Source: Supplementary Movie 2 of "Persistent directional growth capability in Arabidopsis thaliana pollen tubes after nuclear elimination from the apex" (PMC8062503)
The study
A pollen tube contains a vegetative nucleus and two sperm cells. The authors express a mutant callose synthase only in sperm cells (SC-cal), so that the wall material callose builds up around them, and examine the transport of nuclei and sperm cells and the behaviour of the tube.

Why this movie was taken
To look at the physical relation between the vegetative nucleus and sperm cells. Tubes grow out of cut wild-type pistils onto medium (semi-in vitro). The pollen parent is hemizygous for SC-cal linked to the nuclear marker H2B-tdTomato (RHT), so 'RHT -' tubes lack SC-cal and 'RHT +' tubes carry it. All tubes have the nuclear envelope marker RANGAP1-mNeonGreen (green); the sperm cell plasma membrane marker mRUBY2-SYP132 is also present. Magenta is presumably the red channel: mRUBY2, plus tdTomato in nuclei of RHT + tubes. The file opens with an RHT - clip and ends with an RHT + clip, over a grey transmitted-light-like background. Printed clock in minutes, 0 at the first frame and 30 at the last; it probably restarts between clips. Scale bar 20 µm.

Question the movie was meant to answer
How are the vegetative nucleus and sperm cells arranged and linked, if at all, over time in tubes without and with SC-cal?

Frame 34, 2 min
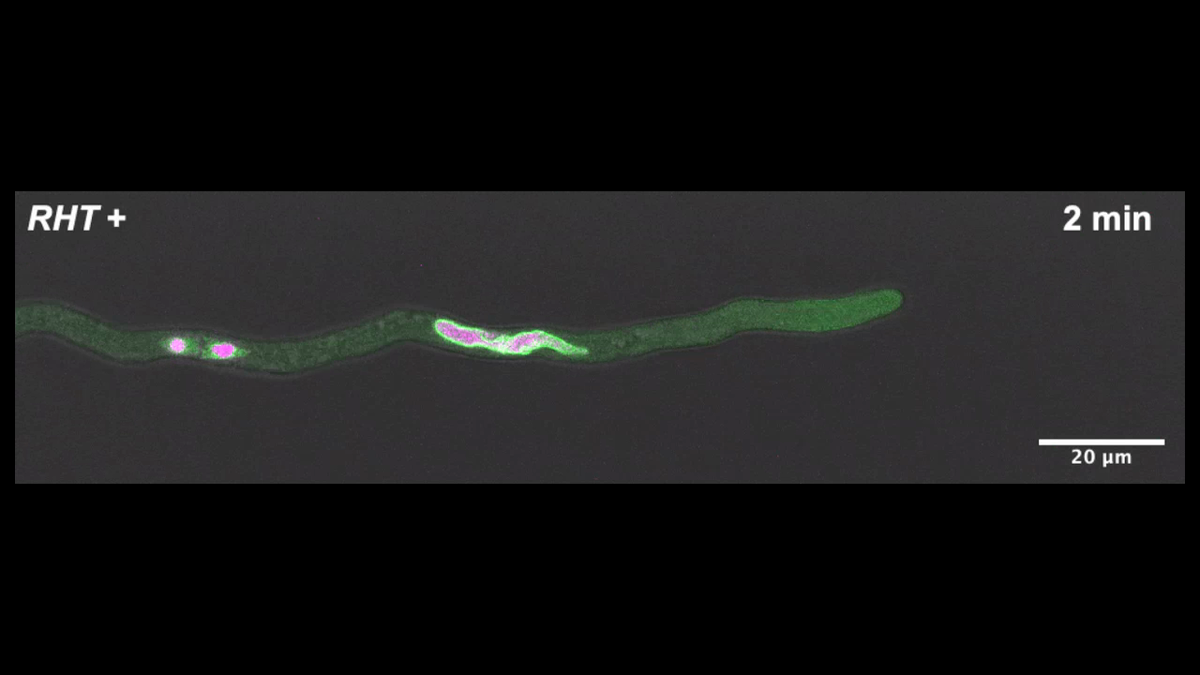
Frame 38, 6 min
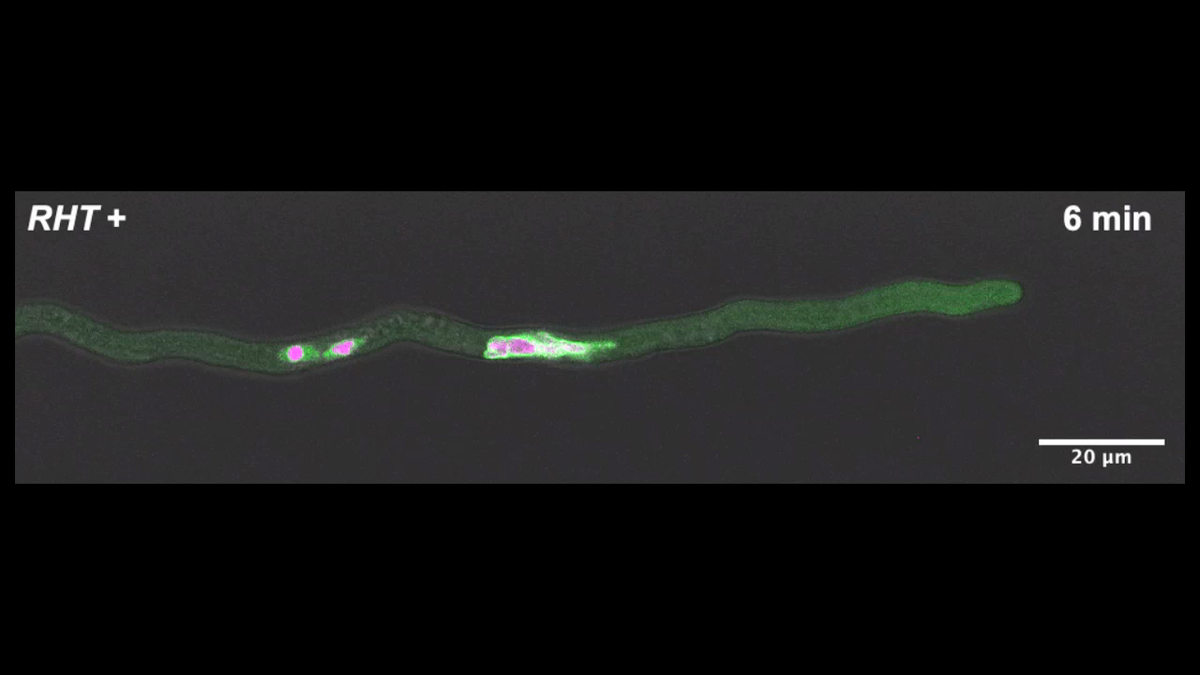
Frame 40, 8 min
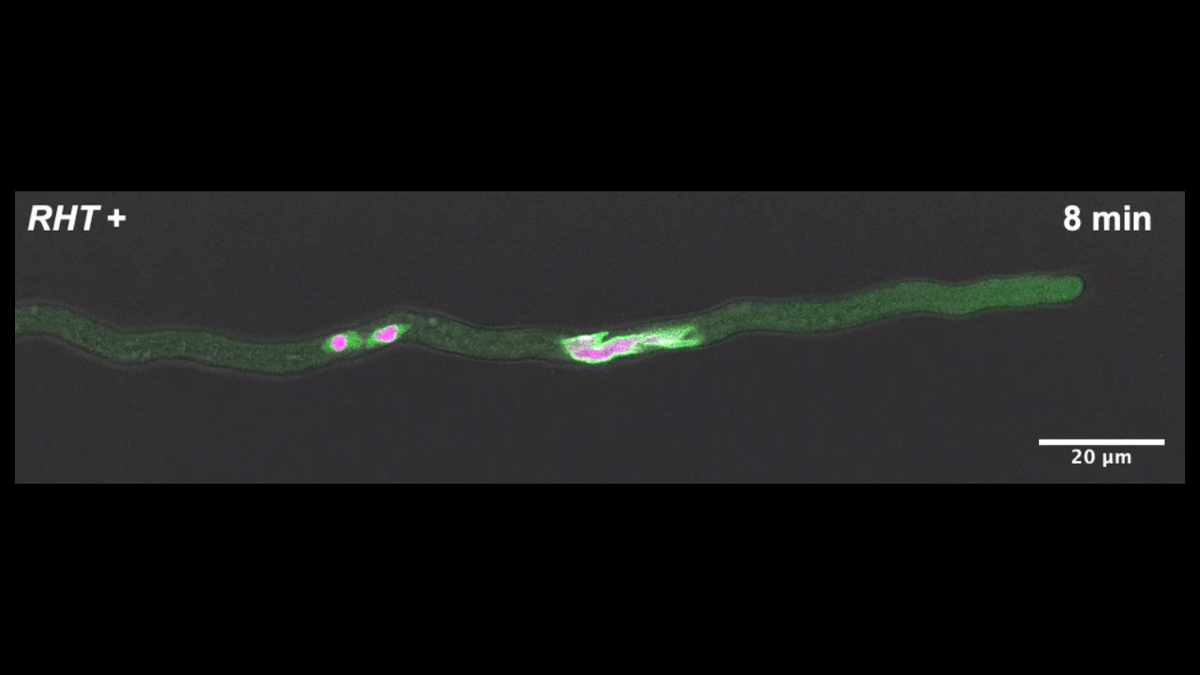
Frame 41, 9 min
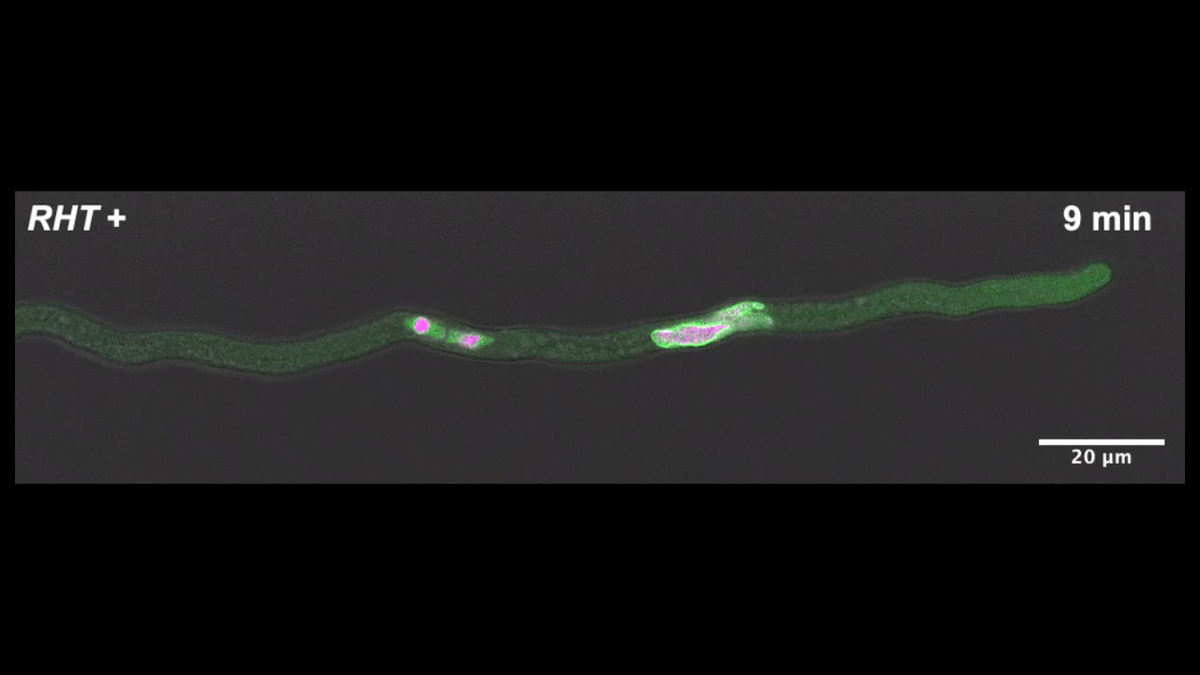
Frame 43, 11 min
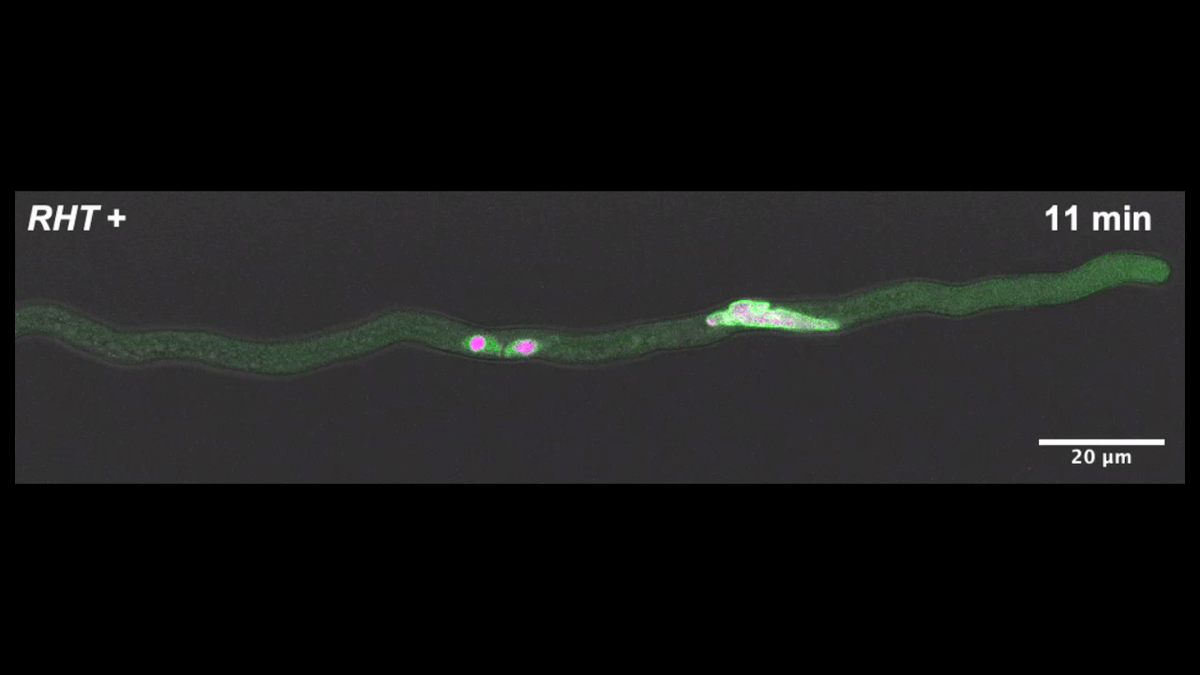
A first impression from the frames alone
The vegetative nucleus folds into grooves and near-separate chromatin compartments, then smooths again within a minute or two. Seen: at 12 min H2B forms a long narrow core with RANGAP1-bright borders and lengthwise lines. At 14 min RANGAP1 lines cut across the nucleus at the kink and outline separate lobes. At 17 min H2B sits in two bodies with a bright, chromatin-poor zone between them. At 15-16 min it is one body again. The notes describe outer shape but not this internal partitioning. Inference: cytoskeletal tracks may press grooves into the envelope, or the nucleus may fold on itself when front and rear are pulled differently. No sperm cell touches it, so the folds are generated without sperm contact. Overlapping lobes in one optical section could look similar.

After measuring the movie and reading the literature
A pollen-tube nucleus is a shifting, lobed body
In one Arabidopsis pollen tube the vegetative nucleus shows envelope lines across its image in a pattern that changes between one-minute frames, but its DNA marker does not dip at those lines, so overlapping lobes of an already known lobed nucleus fit better than separate chromatin compartments.

The deciding test, a z-stack, does not exist in this file, so the three-dimensional form of this nucleus stays open. What can be tested goes against the reader's main claim.

The vegetative nucleus is a long, soft body carried behind the growing tip. In the callose-bearing tube, with sperm cells well behind, envelope lines run inside its image: lengthwise in frame 44, twice across it in frame 46 around a 2-µm lobe. Against a synthetic smooth nucleus with the same outline, rim and noise, internal ridges exceed twice the control in 19 of 21 frames. My first measure, counting dark basins, failed that control and is withdrawn.

Chromatin is not generally divided. H2B at the ridges is above its flanks in 21 of 21 frames, mean +8.6 against +6.2 for position-matched points; a simulated loss of only 30% would have turned it negative in 18 of 21. The zone called chromatin-poor at 17 min has red 196 between bodies of 203 and 194; saturated green over red simply displays white. Green does not leak into red. Two places disagree: beyond a sharp step in frame 39 red falls from 221 to 163, and in frame 46 the walls carry less red than the lobe and a slit notches the red outline. Brief local clefts therefore remain possible. Nor does the nucleus simply smooth at 15-16 min; frame 48 is partitioned again.

The tube with sperm close behind shows such lines too, in 20 of 31 frames by the same test despite clipped green. With one tube per genotype, this says only that lines can occur in both conditions.

I favour one lobed nucleus whose lobes overlie each other and are rearranged between frames. The H2B result excludes substantial average loss but does not by itself prove two layers; shallow grooves would pass too. Some straight-ended steps may be movement during acquisition: the nucleus moved about 13 µm between frames 40 and 41, and the Methods do not say how this movie was sectioned, though sperm nuclei are not doubled. Cytoskeletal grooves and differential pulling are untested.

The paper uses the movie for tethering; Figs 3 and 5 and the supplementary legends show no envelope. Lobing of this nucleus is known, including electron microscopy in the Arabidopsis tube. What is left is a live, one-minute view of a known form in one tube per genotype: modest, and unresolved without fast z-stacks.

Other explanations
1. Filaments pressing grooves (about 15% as main cause). For: F-actin lies in onion nuclear grooves (review). Against: lines also run across the tube; no average red loss at lines. No filament marker here. 
2. Front and rear pulled differently, folding the nucleus (about 30% as the driving force; compatible with the main reading). For: length varies 17-30 µm. No force measured. 
3. Movement during acquisition, or slices taken at different times (15-20% as cause of some sharp steps). For: straight-ended steps in frames 18, 32, 39; centroid moved about 13 µm between frames 40 and 41. Against: sperm nuclei in the same frames are not doubled. Methods do not state stack or section for this movie. 
4. Noise or codec (under 3%): checks. 
5. Colour merge mimicking missing chromatin in frame 49 (about 90%): a check.

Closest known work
Nearest opened: PMC11828830 (passages): electron microscopy of in vitro Arabidopsis pollen tubes shows the vegetative nucleus lobed and highly elongated. Same structure and stage; differs: fixed. Left as new: a live view of envelope lines changing at one-minute sampling, in one tube per genotype.
PMC8222917 (passages opened): review; this nucleus is irregular, often lobulated, highly invaginated in Arabidopsis pollen, changes shape while moving in the grain and elongates in the tube; grooves and F-actin in onion nuclei.
PMC7529407 (passages opened): wild-type nucleus stretched, wit12 rounder; outer shape only.
PMC11211427 (passages opened): nuclear morphology changes when microtubules are disassembled; sperm drag suggested. Here lines also occur with sperm detached.
PMC7921805, PMC4765795 (passages opened): transport, nothing matching.
PMC4136564 and PMC102228 unavailable. Goto 2020 and Heslop-Harrison 1989 known only as cited in opened papers.

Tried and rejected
Basin counting: failed the smooth-nucleus control in RHT+ and withdrawn. Whole-interior green/red correlation: from -0.51 to +0.41 in frames 32-52, uninformative. Codec grid: no alignment. Bright-minus-dark-window red: mean -2.6, range -40 to +28, above zero in only 8 frames; the -40 is frame 39. Genotype comparison abandoned, RHT- green clipped. Movie 1 montage mostly caught the scale bar. A check was empty; a check returned nothing and was rerun cropped.

